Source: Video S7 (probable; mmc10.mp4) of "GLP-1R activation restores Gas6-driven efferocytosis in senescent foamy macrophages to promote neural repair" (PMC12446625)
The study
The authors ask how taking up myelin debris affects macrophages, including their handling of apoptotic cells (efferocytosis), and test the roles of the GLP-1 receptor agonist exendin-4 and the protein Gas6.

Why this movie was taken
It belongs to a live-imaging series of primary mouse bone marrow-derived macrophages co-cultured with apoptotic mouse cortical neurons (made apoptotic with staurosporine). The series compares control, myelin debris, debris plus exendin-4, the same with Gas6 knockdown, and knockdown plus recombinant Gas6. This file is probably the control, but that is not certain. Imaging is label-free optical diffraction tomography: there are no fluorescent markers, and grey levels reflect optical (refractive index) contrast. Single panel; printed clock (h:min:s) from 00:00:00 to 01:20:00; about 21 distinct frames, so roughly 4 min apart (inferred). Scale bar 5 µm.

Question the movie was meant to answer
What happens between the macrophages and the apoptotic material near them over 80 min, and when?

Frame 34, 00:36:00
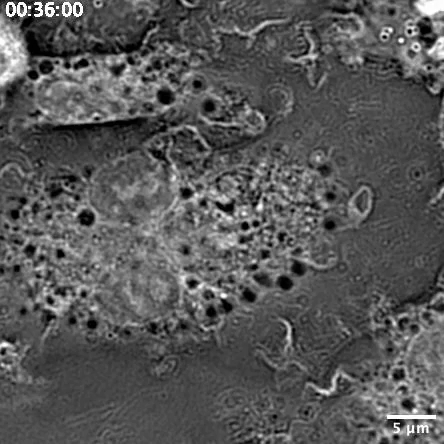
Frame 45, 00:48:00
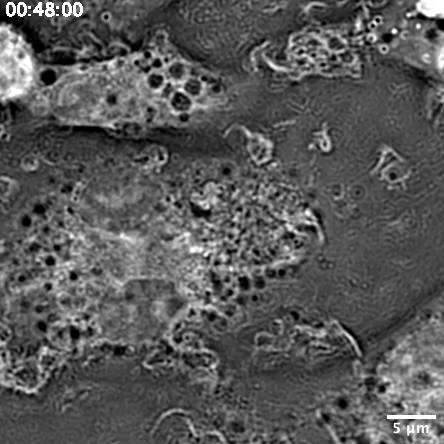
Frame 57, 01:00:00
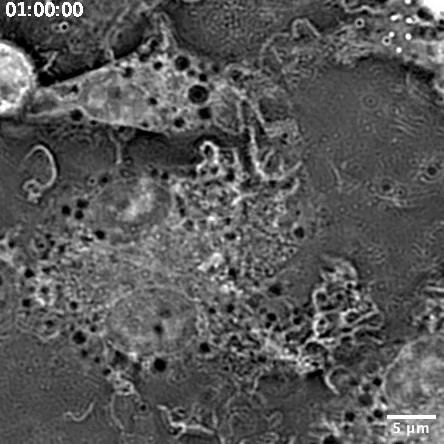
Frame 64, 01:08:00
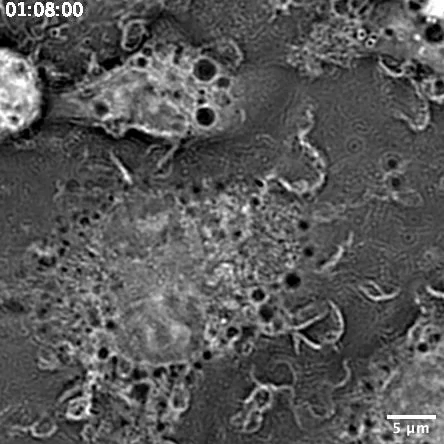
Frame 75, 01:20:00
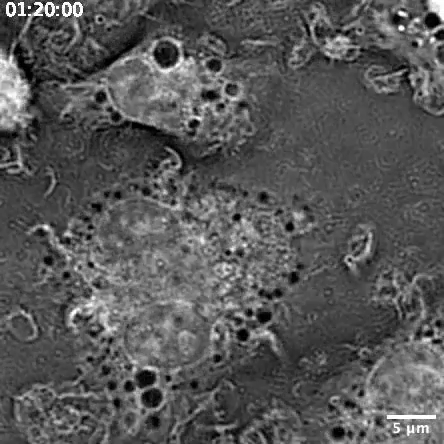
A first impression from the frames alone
The mass springs back as the macrophage's tail loosens, as if it had been towed under tension. In the frames, the visible edge of the mass creeps inward, with a small setback near 60 min, and reaches its furthest position at about 64-72 min. It then recedes by roughly 1.5 µm within the single interval from 72 to 76 min and stays there at 80 min. In the same interval the tail changes from a taut, fibrous wedge reaching the mass to loose, granular material. The macrophage nucleus barely moves, so the cell did not simply step away. Established knowledge: tethers and rear adhesions under actomyosin tension recoil when they release. Inference: the macrophage was pulling a bound partner without engulfing it, and the bond or tail then partly failed. Binding with pulling but no cup would be an outcome distinct from both non-recognition and engulfment. The mass could instead be a live cell that moved or contracted.

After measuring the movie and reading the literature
Neighbour's edge retreats; no clear elastic spring-back
In one pair of neighbours, the edge of a dense round body beside a crawling macrophage moved back about 1.4 µm once, within one 4-minute gap, but nothing measured shows that it had been towed or that a tail snapped.

This is one event in one pair of neighbours, and the tests that could prove towing (fast imaging, the full field, cutting the tail, myosin inhibition, a death marker) cannot be run on this movie.

At the upper left a macrophage crawls right, away from a dense rounded body at the frame edge, drawing out a tapering tail towards it. The first reader saw the body slip backwards as the tail seemed to loosen, and proposed release of tension.

The slip is real. Of 13 intervals from 28 to 80 min, one, 72-76 min, has a large backward step: 12-14 px, or about 1.3-1.5 µm, by several estimators. The next largest is about 4 px. The large cell did not share it, although its matches are weak.

The rest of the description is weaker. The macrophage was not still: it stepped about 1 µm right in the same interval, then back. The tail turned granular mainly near the cell body. Its outer half became smoother, kept its orientation, and still extended towards the body at 76 min; its contrast faded mainly at 80 min, after the slip. The dark halo hides the contact itself.

Towing predicts that the two should move together. Over 13 intervals their steps do not correlate (r=-0.24, p=0.42; 6 in the same direction, 7 opposite). From 52 to 72 min the macrophage advanced by a summed 36 px and the body by about 2 px. With so few and noisy steps this does not prove independence.

Similar jumps occur without a comparable tail: 5 of 20 intervals for a rounded mass in mmc12, 17 of 20 for a free body in mmc9. Against that, a round body beside a macrophage in mmc6 is mostly steadier late in its movie. The body and macrophage also shared some rightward movement before 48 min, and the slip is exceptional within this movie. The body's brightness rose at the slip, so a changed optical section stays possible.

Figure 3L shows that this field is debris plus exendin-4, not the control. The paper outlines a different target. Figures 2, 4, S3, S4 and S6 do not plot this pair. The nearest opened paper, PMC13117700, already reports targets that stay attached without engulfment or detach; only tail recoil would be new.

My reading, at about 65%, is independent movement of two neighbours plus an ordinary trailing tail; a changed section is about 17% and recoil about 13%. Seen: the retreat, the opposite step, the persisting tail. Untested: attachment, force and the identity of the body. No claim extends beyond this pair.

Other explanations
1. Recoil after a tensed tail or bond gives way (the first reader's view), about 13%. FOR: one large backward step (1 of 13 intervals) then a plateau; the pair separates in that interval; partial joint rightward movement before 48 min. AGAINST: no step coupling; no gap or shortened tail is visible; distal tail contrast fades mainly at 80 min, after the retreat. 4-min sampling cannot show a recoil time course.
2. Changed optical section through a rounded body, or a display effect, about 17%. FOR: images appear to be two-dimensional views of 3D tomograms (inference); dark halos hide the contact. AGAINST: fitted radius 40.1, 41.4, 42.4 px and macrophage-area sharpness 9.4, 9.2, 9.2 at 72, 76, 80 min, though only an arc of the mass is visible; mass brightness did rise from 186 to 208, which leaves this rival open.
3. Stage drift, about 3%: the large cell does not share the shift, but its match scores are low.
4. The macrophage pushes the mass back, about 2%: its body moved the other way.
The mass may be an apoptotic neuron or a live or dying macrophage; dark inclusions do not decide.

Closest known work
Nearest opened: PMC13117700 (passages read), macrophages on IgG-coated microneedles and beads. Same: extension then retraction, reversal of cell movement, beads that stay attached for long without engulfment or detach. Differs: opsonised targets and 5 s imaging for the beads; no recoil of a body at the tail seen in the passages read. Left as new: only a possible tail-towing and recoil, which is not shown here.
PMC7262594 (opened by word search only; drag, pull, tether, retract gave no match): corpse engulfment modes in fly macrophages.
Abstract openings only, not opened: PMC4669715 (tethering receptors secure apoptotic cells), PMC8585483 and PMC6946705 (forces on targets), PMC3174955 (bacteria on the neutrophil rear), PMC3808352 and PMC6635457 (actomyosin-dependent rear retraction).
Six searches found no report of a macrophage tail towing and releasing an apoptotic cell: a weak negative.

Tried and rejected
Phase correlation failed on a library argument and was replaced by template matching, scores mostly 0.4-0.8, so single shifts are rough; from 32 to 36 min the three templates disagree (-10, +9, -16), and I kept the median. Templates in a check were placed by eye. Circle fits are unreliable at 48 and 56 min (radius 60-66 px). Automatic cell widths were noisy and unused. A mid-right mmc12 cell could not be tracked. mmc12 steps at threshold 100 reached +29 px, probably neighbouring texture, so threshold 120 is quoted; its scale bar is about 52 px, so 14-18 px is about 1.3-1.7 µm. My first report called the mmc6 body static by eye; tracking shows it is steady late but not early, and the template includes part of the macrophage.

